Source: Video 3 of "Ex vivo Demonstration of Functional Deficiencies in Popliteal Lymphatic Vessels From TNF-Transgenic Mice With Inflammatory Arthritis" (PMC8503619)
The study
The authors remove popliteal lymphatic vessels from wild-type mice and from TNF-transgenic male mice, which develop arthritis, and measure pumping ex vivo. TNF-transgenic mice are grouped by whether ultrasound shows the popliteal lymph node as "Expanding" or "Collapsed"; these words describe the node, not the vessel.

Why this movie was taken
It is one of three example recordings, one per group. By file order and text this is the TNF-transgenic "Collapsed" group (9-11 months old); no label in the frames confirms this. It is presumably without drug. The vessel is cannulated on two micropipettes at 37°C in Krebs buffer. Top: transmitted-light image, no fluorescent marker. Middle: input (Pin, blue) and output (Pout, red) pressure, both held at about 3 cmH2O. Bottom: tracked inner diameter (µm) against time (min). The printed clock runs from 52.40 to 53.85 min (0 to 86.8 s). No scale bar.

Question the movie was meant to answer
Does the isolated vessel contract spontaneously at constant pressure, and if so how often and by how much does its diameter change?

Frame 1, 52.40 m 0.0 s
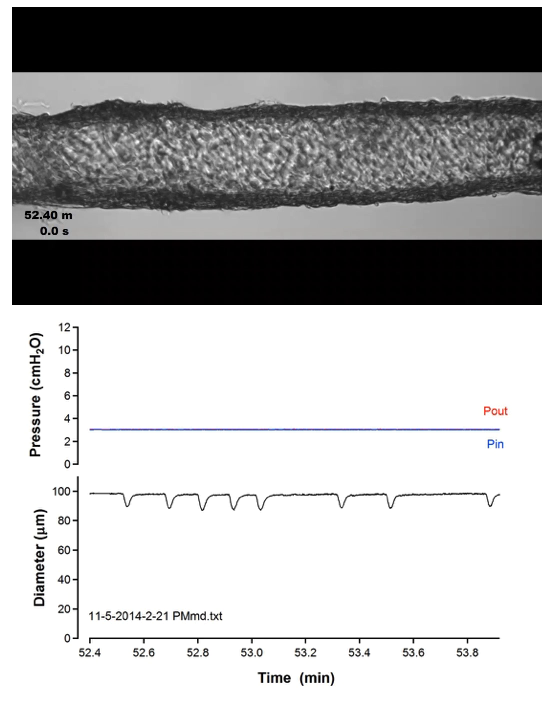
This collecting lymphatic, which normally drains the lower hind limb into the popliteal node, is at rest between beats, its inner diameter near 98 µm at the start of the trace. A thin endothelium lines the lumen, and muscle cells in the wall supply the pump. In collecting lymphatics generally, a pacemaker depolarisation fires an action potential, calcium enters through L-type channels, and gap junctions spread the signal so that a segment squeezes almost together; one-way valves then direct the lymph. No valve leaflets are clear here.

Both pipettes hold about 3 cmH2O, so the wall is stretched but no pressure difference drives flow. With nerves and limb movement also removed, beating must come from the vessel itself. The experiment asks whether chronic TNF-driven arthritis has weakened that intrinsic pump.

The full trace, already drawn, shows that pacemaking survives: eight beats in about 1.5 minutes, roughly five per minute, but unevenly spaced. Each narrows the lumen only to about 87–90 µm, or 8–11%; at constant length a round lumen would lose about 16–20% of its cross-section, a partial squeeze. The dark wall bands look thick, possibly from added cells or matrix, although light refraction at the edges exaggerates them. Poor muscle shortening, a stiff wall or weak calcium entry could each explain the shallow beats.

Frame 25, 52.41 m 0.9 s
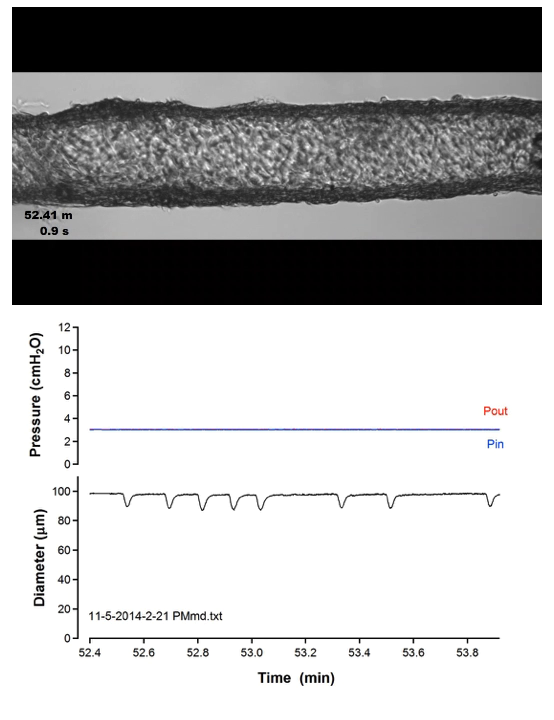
The vessel leaves diastole and begins a beat. It is still at first, as expected between pacemaker discharges, then from about 0.5 s the lower wall draws inward, clearly by 0.9 s. The movement runs along nearly the whole visible length, including the far segment, and is smallest near the two ends. The opposite wall shifts a little the same way, so part of this is the vessel moving sideways and the true narrowing so far is only about 2%.

Muscle cells along the segment apparently shorten together, as expected if gap junctions spread one action potential through them, rather than from a single local spot. A passive tug from contraction outside the view is not excluded by so short a movement. Pressure is steady at both ends, so a pressure change is an unlikely cause.

The diameter trace is flat here and dips only about 7–8 seconds later. The tracking site may lie elsewhere, or video and trace may be offset, so one brief movement does not yet establish a beat.

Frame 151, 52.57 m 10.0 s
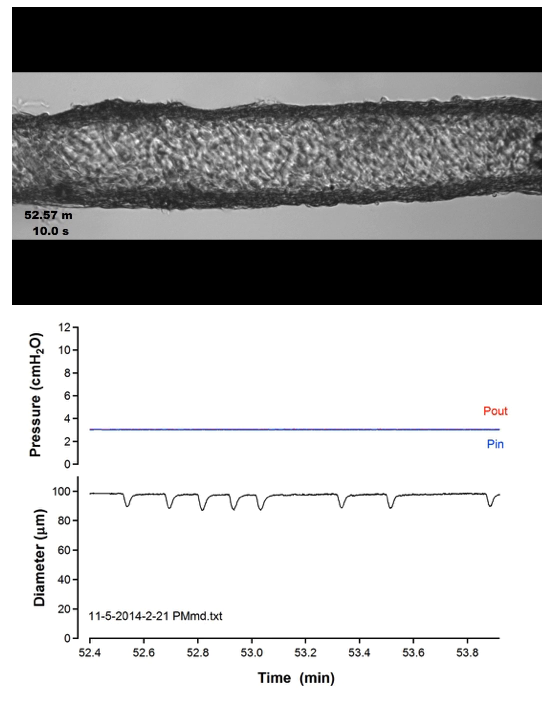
The vessel completes its first beat, relaxes, and then rests in diastole. The lower wall is furthest in at about 1.1–1.3 s, then moves back outward; the lumen has regained about two thirds of its narrowing by 2.4 s and nearly all by about 4 s. Both walls then stay still until the last moment of the interval. A full inward and outward cycle makes the movement at 0.9 s a real muscle contraction, not just a sideways shift.

Relaxation probably follows as the muscle pumps calcium back into stores or out of the cell and myosin is dephosphorylated, letting the steady 3 cmH2O re-stretch the wall. The quiet seconds afterwards are presumably the pacemaker's slow depolarisation toward threshold, though voltage and calcium are not measured.

The trace places its first dip near 8.4 s, yet the imaged vessel is wide at 8.5 s. A video-trace offset of about 7 s would explain this, making that dip the beat just seen. A tracking site outside this view remains possible; if the offset is right, the second beat is due now, and the lower wall may just be starting inward at 10.0 s.

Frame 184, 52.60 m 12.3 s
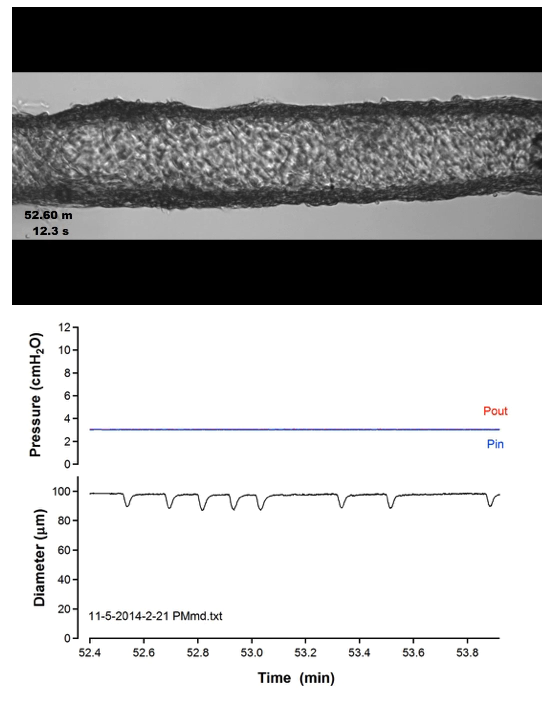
The lymphatic fires its second spontaneous beat and is about three quarters relaxed again within 2.3 s. The lower wall draws inward between about 10.0 and 10.8 s, then eases back, still a little short of its resting position at 12.3 s. The upper wall moves much less, so the narrowing is shallow and the lumen stays wide open throughout.

This timing supports the earlier guess of a video–trace offset. The beat peaks about 9.5 s after the one near 1.2 s, matching the 9.3 s between the first two dips on the trace, with the trace running about 7 s late.

With both pressures unchanged, the trigger most likely came from the wall's own pacemaker, probably through a brief calcium-driven muscle twitch. The pacemaker therefore still reaches threshold, while shortening is weak. The frames cannot separate poor calcium entry, weak muscle or a stiff wall, and with equal end pressures and no clear valve, they do not show whether any lymph moved forward.

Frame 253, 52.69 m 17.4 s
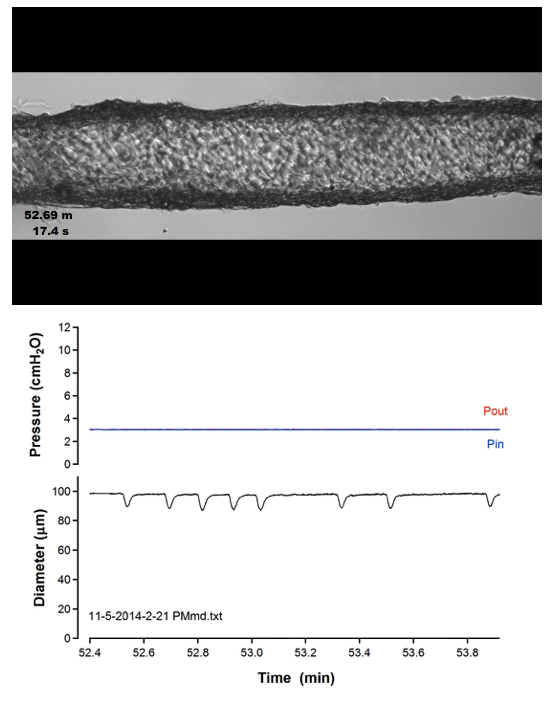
The lymphatic finishes relaxing and settles into diastole. The lower wall recovers its last quarter of movement slowly, over about 12.3–14.5 s, and both walls then hold to 17.4 s, with no local twitch or travelling constriction. Release therefore has a quick phase and a slow tail, as expected if most crossbridges let go early while the last ones, or a viscous wall, yield more slowly to the steady pressure.

During this pause the pacemaker cells are probably drifting back toward threshold, although no membrane voltage is recorded. The resting width is regained to within a few per cent of the beat's own excursion, so the weak pumping here seems to come mainly from shallow shortening rather than incomplete filling.

Read directly, the trace should be close to the bottom of its second dip at 17.4 s, but the vessel is still wide, which further supports an offset of about 7 s. On that reading the third beat is due within about a second, a shorter interval than the last.

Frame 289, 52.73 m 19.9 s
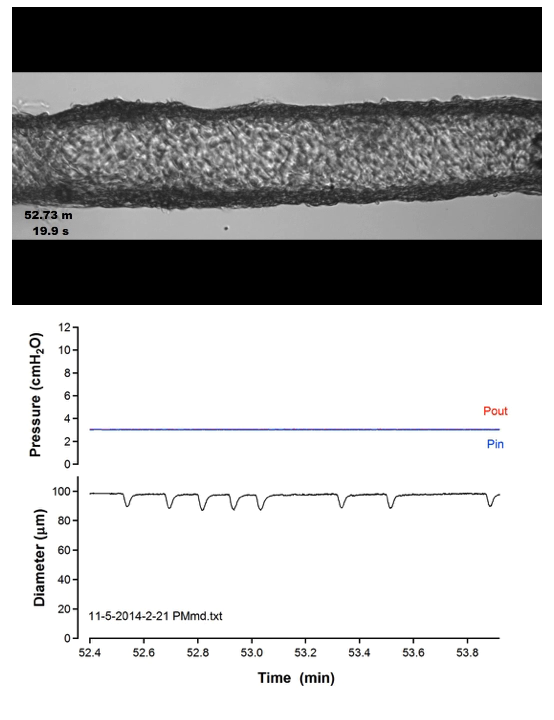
The lymphatic fires its third beat in view, about when predicted, and is roughly three quarters relaxed by 19.9 s. The lower wall draws inward from just after 17.6 s to its narrowest around 18.0–18.6 s, then eases outward more slowly. The far segment moves with the rest, though less near the very end, while the upper wall only shifts slightly the same way; shortening remains weak.

This beat follows the last by about 7.5 s, against 9.5 s before, matching the shortening between the first three dips of the trace and supporting the 7 s offset. Read directly, the second dip also falls near this beat, but it begins too early and the direct reading leaves the previous two beats unexplained.

With pressure constant, altered stretch is an unlikely reason for the shorter pause. The pacemaker probably depolarised faster: in mouse lymphatics, calcium released through IP3 receptors opens ANO1 chloride channels that drive this rise (PMC12632312). Neither was measured here. The squeeze is not obviously stronger at the faster pace, so pacing and force may be affected separately.

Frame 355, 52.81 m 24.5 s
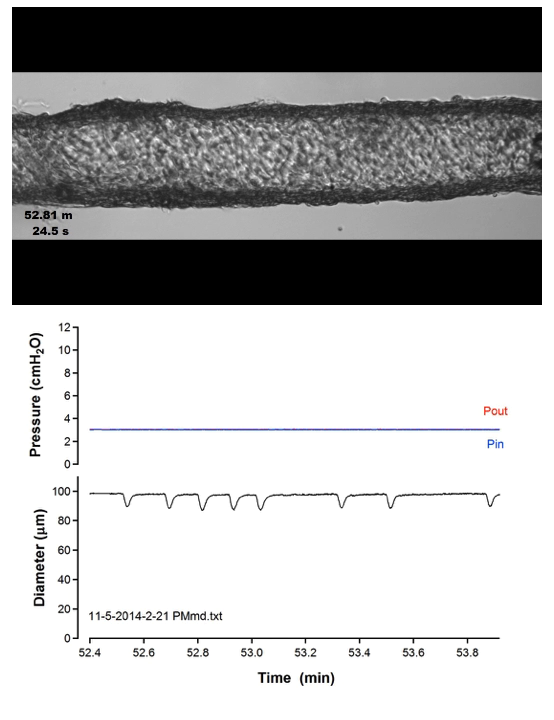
The lymphatic finishes relaxing from the third beat and rests only briefly. The lower wall moves outward quickly to about 20.7 s and then creeps further out until about 24 s, with no local twitch or travelling constriction. In the last quarter-second, by 24.5 s, it is already drawing inward again: the fourth beat is starting.

The pause does not quite restore the width held before the first beat. The lumen stays narrower by a few per cent of the stroke, and the matching stretch of trace has sagged from about 98.4 to 97.5–97.7 µm. A little tone is therefore left over as beats come closer together, probably from calcium or crossbridges not fully cleared, though a slowly yielding wall would look the same. The residue is small beside the 9–10 µm stroke, so weak shortening remains the main limit on pumping.

Read directly, the trace should be well into its third dip by now, yet the lumen was wide a moment earlier, so the 7 s offset still fits better. The new beat begins slightly sooner after its predecessor than the third did.

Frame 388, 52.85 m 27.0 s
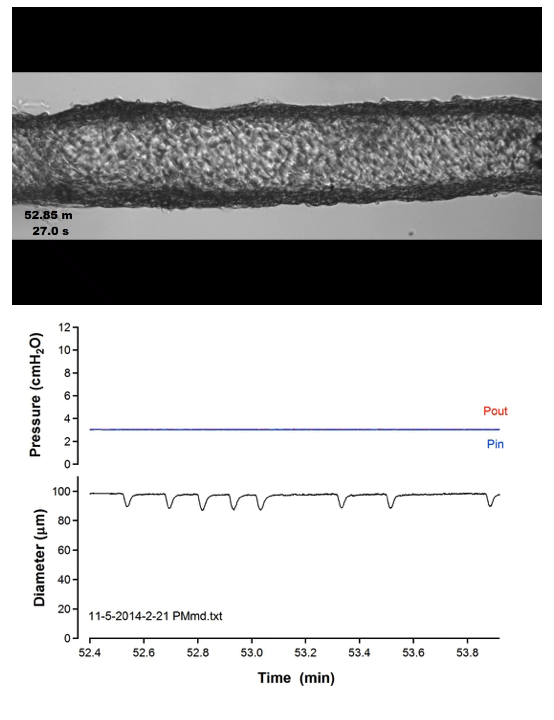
The lymphatic fires its fourth beat in view. The lower wall draws inward from about 24.4 s to its narrowest at 25.0–25.4 s, by as much as in earlier beats, then eases back and has regained about three quarters of the movement by 27.0 s. The upper wall only shifts slightly the same way and the lumen stays wide open, so the squeeze is as shallow as before but no shallower.

The interval from the third beat is just under 7 s, so the pacemaker keeps its quicker pace at constant pressure. Calcium left over from the previous beat, or fuller internal stores, could be bringing the muscle to threshold sooner, though this is a guess. This beat starts from a lumen that had not fully re-widened, so part of any deeper trough on the trace would reflect leftover tone rather than a stronger twitch.

Read directly, the trace's third dip also bottoms near 25 s, because the beat interval now nearly equals the offset. This beat therefore cannot decide between the two alignments; the longer pauses later should.

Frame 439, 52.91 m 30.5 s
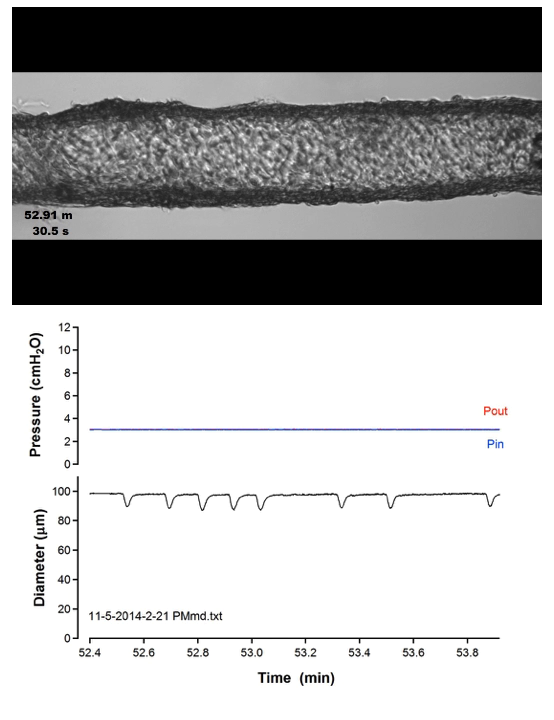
The lymphatic relaxes slowly from its fourth beat, pauses for about a second, and begins its fifth. The lower wall keeps easing outward until about 29.5 s, without a local twitch or travelling constriction, and holds until 30.3 s. By 30.5 s it is moving inward along the segment: a new contraction has started.

This short rest is not quite enough to restore the resting width. The lumen begins the next beat narrower than at the start of the movie by nearly a tenth of a stroke, and the matching trace baseline is about 1 µm lower. Closely spaced beats thus leave slight residual tone, probably because calcium clearance or crossbridge release is unfinished, although neither is measured. Calcium left from recent beats could also be speeding the pacemaker's rise to threshold.

The third and fourth beats were narrowest about 6.5–7 s before the matching dips. The fifth beat should then peak around 31–31.5 s. A direct reading also predicts a beat near 32 s, so the better test comes near 38 s: read directly, the trace predicts another beat there, whereas the offset predicts no beat.

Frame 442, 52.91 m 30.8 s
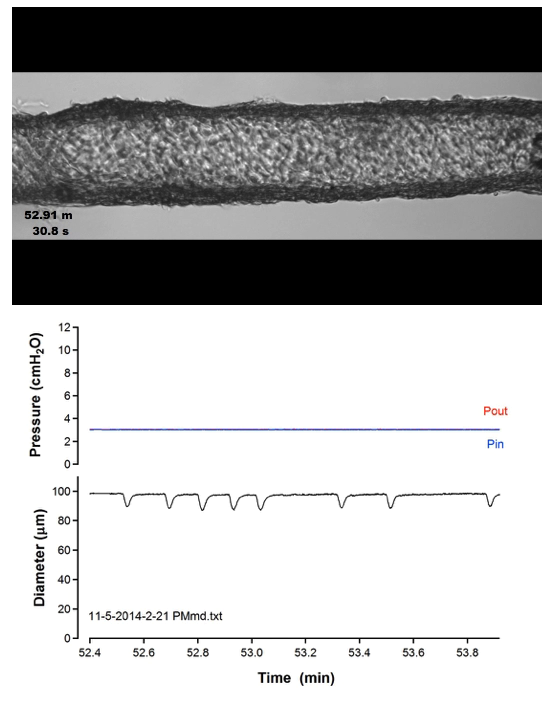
The lymphatic is well into its fifth beat. Within about 0.3 s the lower wall draws most of the way inward along much of the visible length, while the upper wall shifts slightly the same way. The outer width has fallen about 2–3% from rest and the lumen has reached roughly half to two thirds of its usual narrowing, so the muscle is still shortening even though the lower wall has nearly finished its travel; sideways rocking accounts for the difference.

The near-simultaneous movement, with no visible travelling constriction, fits muscle cells coupled through gap junctions and triggered together by a spreading action potential, although frames about 0.2 s apart could miss a fast wave. The speed of this onset, against the second or more needed to re-expand after earlier beats, fits rapid calcium entry followed by slower calcium removal and crossbridge release. Neither calcium nor voltage is measured.

The beat begins roughly 6 s after the fourth, so pacing is still quickening at constant pressure. Its timing fits the 6.5–7 s offset, with narrowest diameter expected near 31.3 s, but the direct reading predicts nearly the same onset, so this beat does not decide between them.

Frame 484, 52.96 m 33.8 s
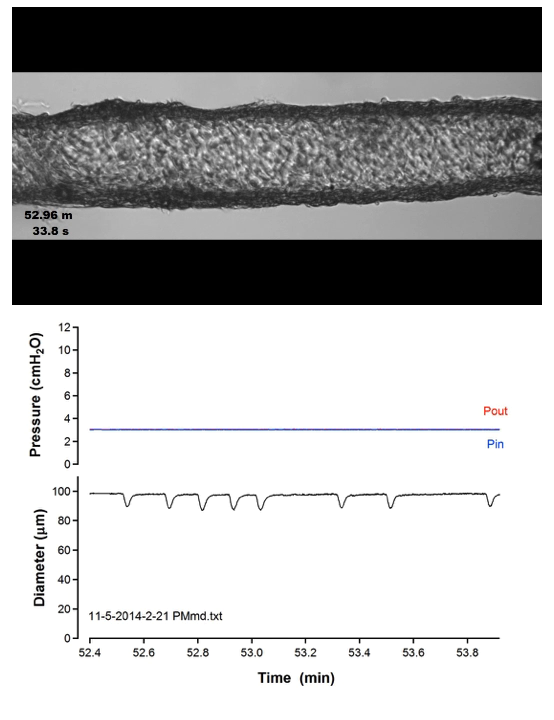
The lymphatic completes its fifth beat and relaxes. The lumen goes on narrowing after 30.8 s to its smallest at about 31.2–31.6 s, while the lower wall stays fully drawn in and the upper wall swings back. The lower wall then eases outward from about 31.8 s; about half the narrowing is gone by 32.5 s and some 85–90% by 33.8 s. Part of the lower wall's movement is the vessel rocking sideways, so true shortening is smaller than that wall alone suggests.

The rapid pull and slower release fit a brief calcium pulse followed by clearance and myosin dephosphorylation, with steady pressure re-stretching the wall. The lumen remains open even at the fastest pacing seen so far, and the vessel has not yet returned to its original width.

Reopening is already under way when the direct trace reaches its fourth minimum near 32 s, mildly favouring the offset. The stronger test remains near 38 s.

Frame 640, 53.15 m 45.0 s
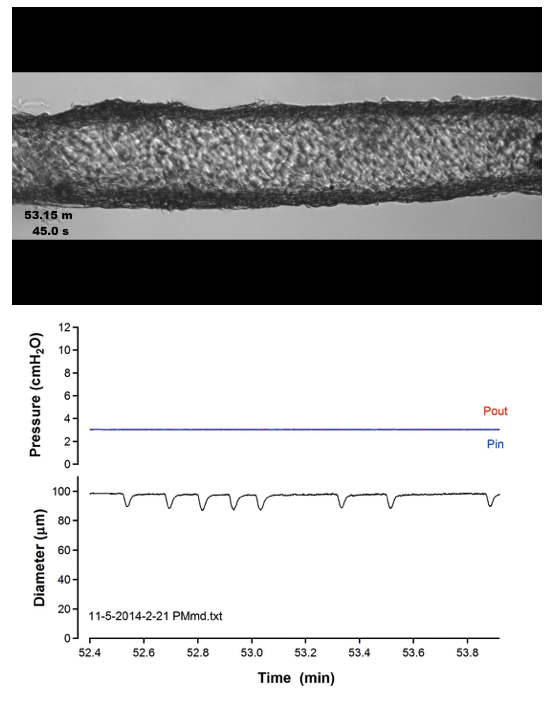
The lymphatic has dropped out of its run of quickening beats into a long diastole. No twitch or travelling constriction appears to 45.0 s, but the wall is not quite at rest: after the last quick relaxation to about 36 s, the lumen goes on widening very slowly. The matching trace sits near 97.4 µm, about 1 µm below its starting width, and begins to recover. The run probably left a little tone, fading as calcium clears, although slow stretching of the wall or tracking drift could look alike.

This settles the timing test: read directly, the trace puts its fifth minimum near 38 s, yet the vessel is wide at 37.4 s. An offset of 6.5–7 s predicts just this quiet, so the beats seen so far correspond to the first five dips.

Pressure stays constant, so the pause probably arises within the wall. The pacemaker may be depolarising more slowly because the beats partly emptied its calcium stores, or because potassium channels or the sodium pump are holding the membrane more negative; overactive KATP channels slow and weaken beating in mouse popliteal lymphatics (PMC10194823). None of these is measured. The sixth beat should peak near 49.5 s, about 18 s after the fifth.

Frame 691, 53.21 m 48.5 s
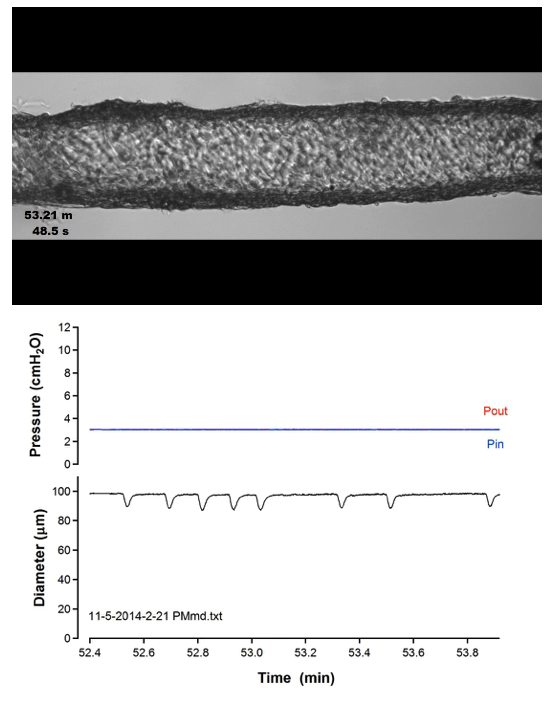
The lymphatic is still in its long diastole, now about 17 s after the fifth beat peaked. Both walls hold their resting positions from 45.0 to 48.5 s, with no local twitch, travelling constriction or convincing start of a beat.

The wall shows no gradual tightening as the expected beat approaches. That fits a muscle that shortens only once an action potential fires: the pacemaker can drift toward threshold while L-type calcium channels stay mostly closed and force stays low. Membrane voltage is not recorded, so the drift itself is inferred. A slow build-up of tone would instead have drawn the walls in, and the trace, flat near 98 µm before the sixth dip, also argues against that.

The quiet remains compatible with the 6.5 s offset, but onset is now due within roughly half a second if the peak is to fall near 49.5 s. Continued stillness beyond 50 s would count against that alignment.

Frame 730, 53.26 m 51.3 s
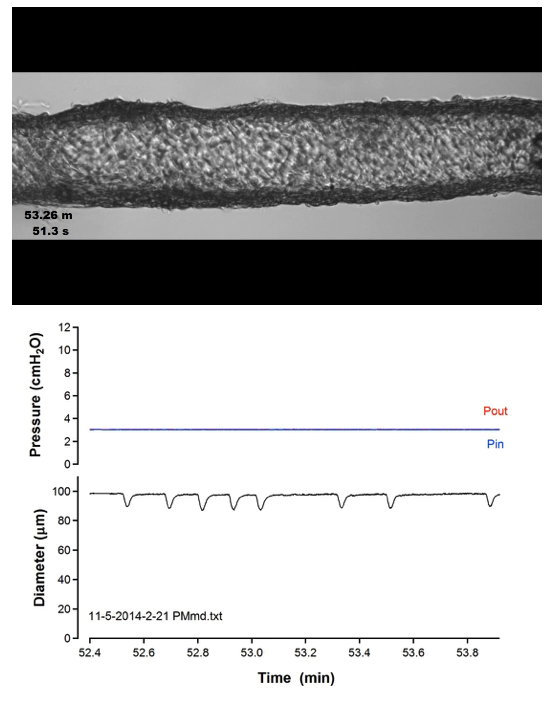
The lymphatic ends its long pause with a sixth spontaneous beat, again shallow. The lower wall moves inward between 48.6 and 49.1 s and is narrowest around 49.1–49.6 s. Release is slower: only about a quarter to a third of the narrowing is gone by 50.0 s, half by about 50.3 s, and roughly four fifths by 51.3 s. The upper wall shifts slightly the same way and the lumen stays open.

The beat comes about 18 s after the fifth, while the direct trace is flat, strongly supporting an offset of about 6.5–7 s. Pressure is unchanged, so the pacemaker probably recovered and reached threshold by itself.

The long rest brings no stronger squeeze: the matching dip reaches about 89 µm, against about 87–88 µm in the cluster. Insufficient recovery time therefore seems an unlikely cause of the weakness. The closely spaced beats were only 1–2 µm narrower, and about half a micrometre of that came from their slightly narrower starting width; residual calcium, which is not measured, could explain both the raised tone and a slightly stronger twitch. The seventh beat should peak near 60 s.

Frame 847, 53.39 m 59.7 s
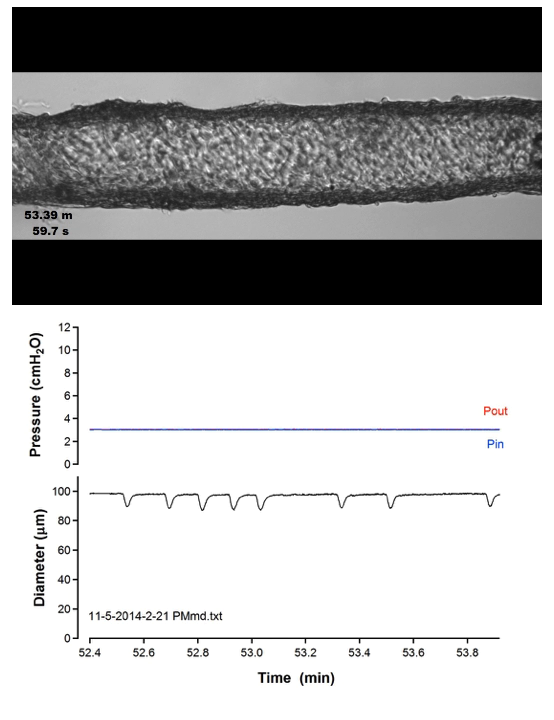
The lymphatic finishes relaxing from its sixth beat and then spends most of this interval in diastole. The lower wall recovers its last part slowly, mostly by 53 s with a faint creep outward to about 56 s, after which both walls hold until about 59.5 s, with no local twitch or travelling constriction.

The direct trace puts its sixth minimum near 56 s, yet the vessel is wide at 55.6 and 56.9 s. This favours the offset again, at about 6.5 s.

The stillness also bears on the irregular rhythm. If pacemakers kept firing but coupling failed, some muscle cells might twitch alone; none do here. More likely no action potential starts, or none reaches this segment from outside the view, probably because depolarisation toward threshold is slow or variable. Voltage is not measured.

At 59.7 s the lumen and lower wall look slightly altered, which could be the first muscle shortening of the seventh beat, but the outline has barely moved and I would not call it a beat yet. Peak narrowing is due near 60 s, about 11 s after the sixth beat.

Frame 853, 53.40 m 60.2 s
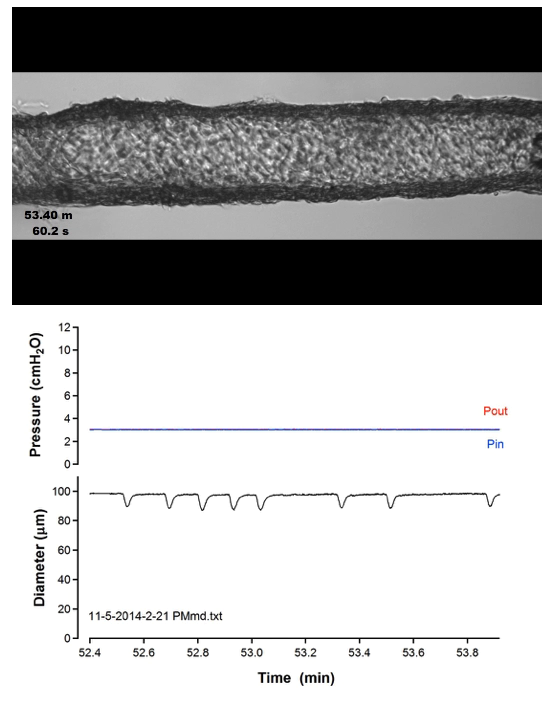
The lymphatic is now clearly in systole, its seventh beat in view, so the slight change I hesitated over at 59.7 s was probably its onset. The lower wall draws inward at 59.9 s and further at 60.2 s, along most of the visible length but least near the two ends. The upper wall shifts slightly the same way, so part of this is the vessel rocking sideways, and net narrowing is only a few per cent.

Muscle force apparently builds over half a second or more, as expected when an action potential admits calcium and crossbridges then form. A dark spot at the lumen's lower margin barely shifts lengthwise, so the visible shortening is mainly around the tube, although cannulation also limits length change.

The beat comes about 11 s after the sixth, as predicted, while the direct trace is flat, again supporting the 6.5–7 s offset. Pacing has partly recovered from the 18 s pause, but the lumen still stays wide open. Whether this is the peak needs later frames.

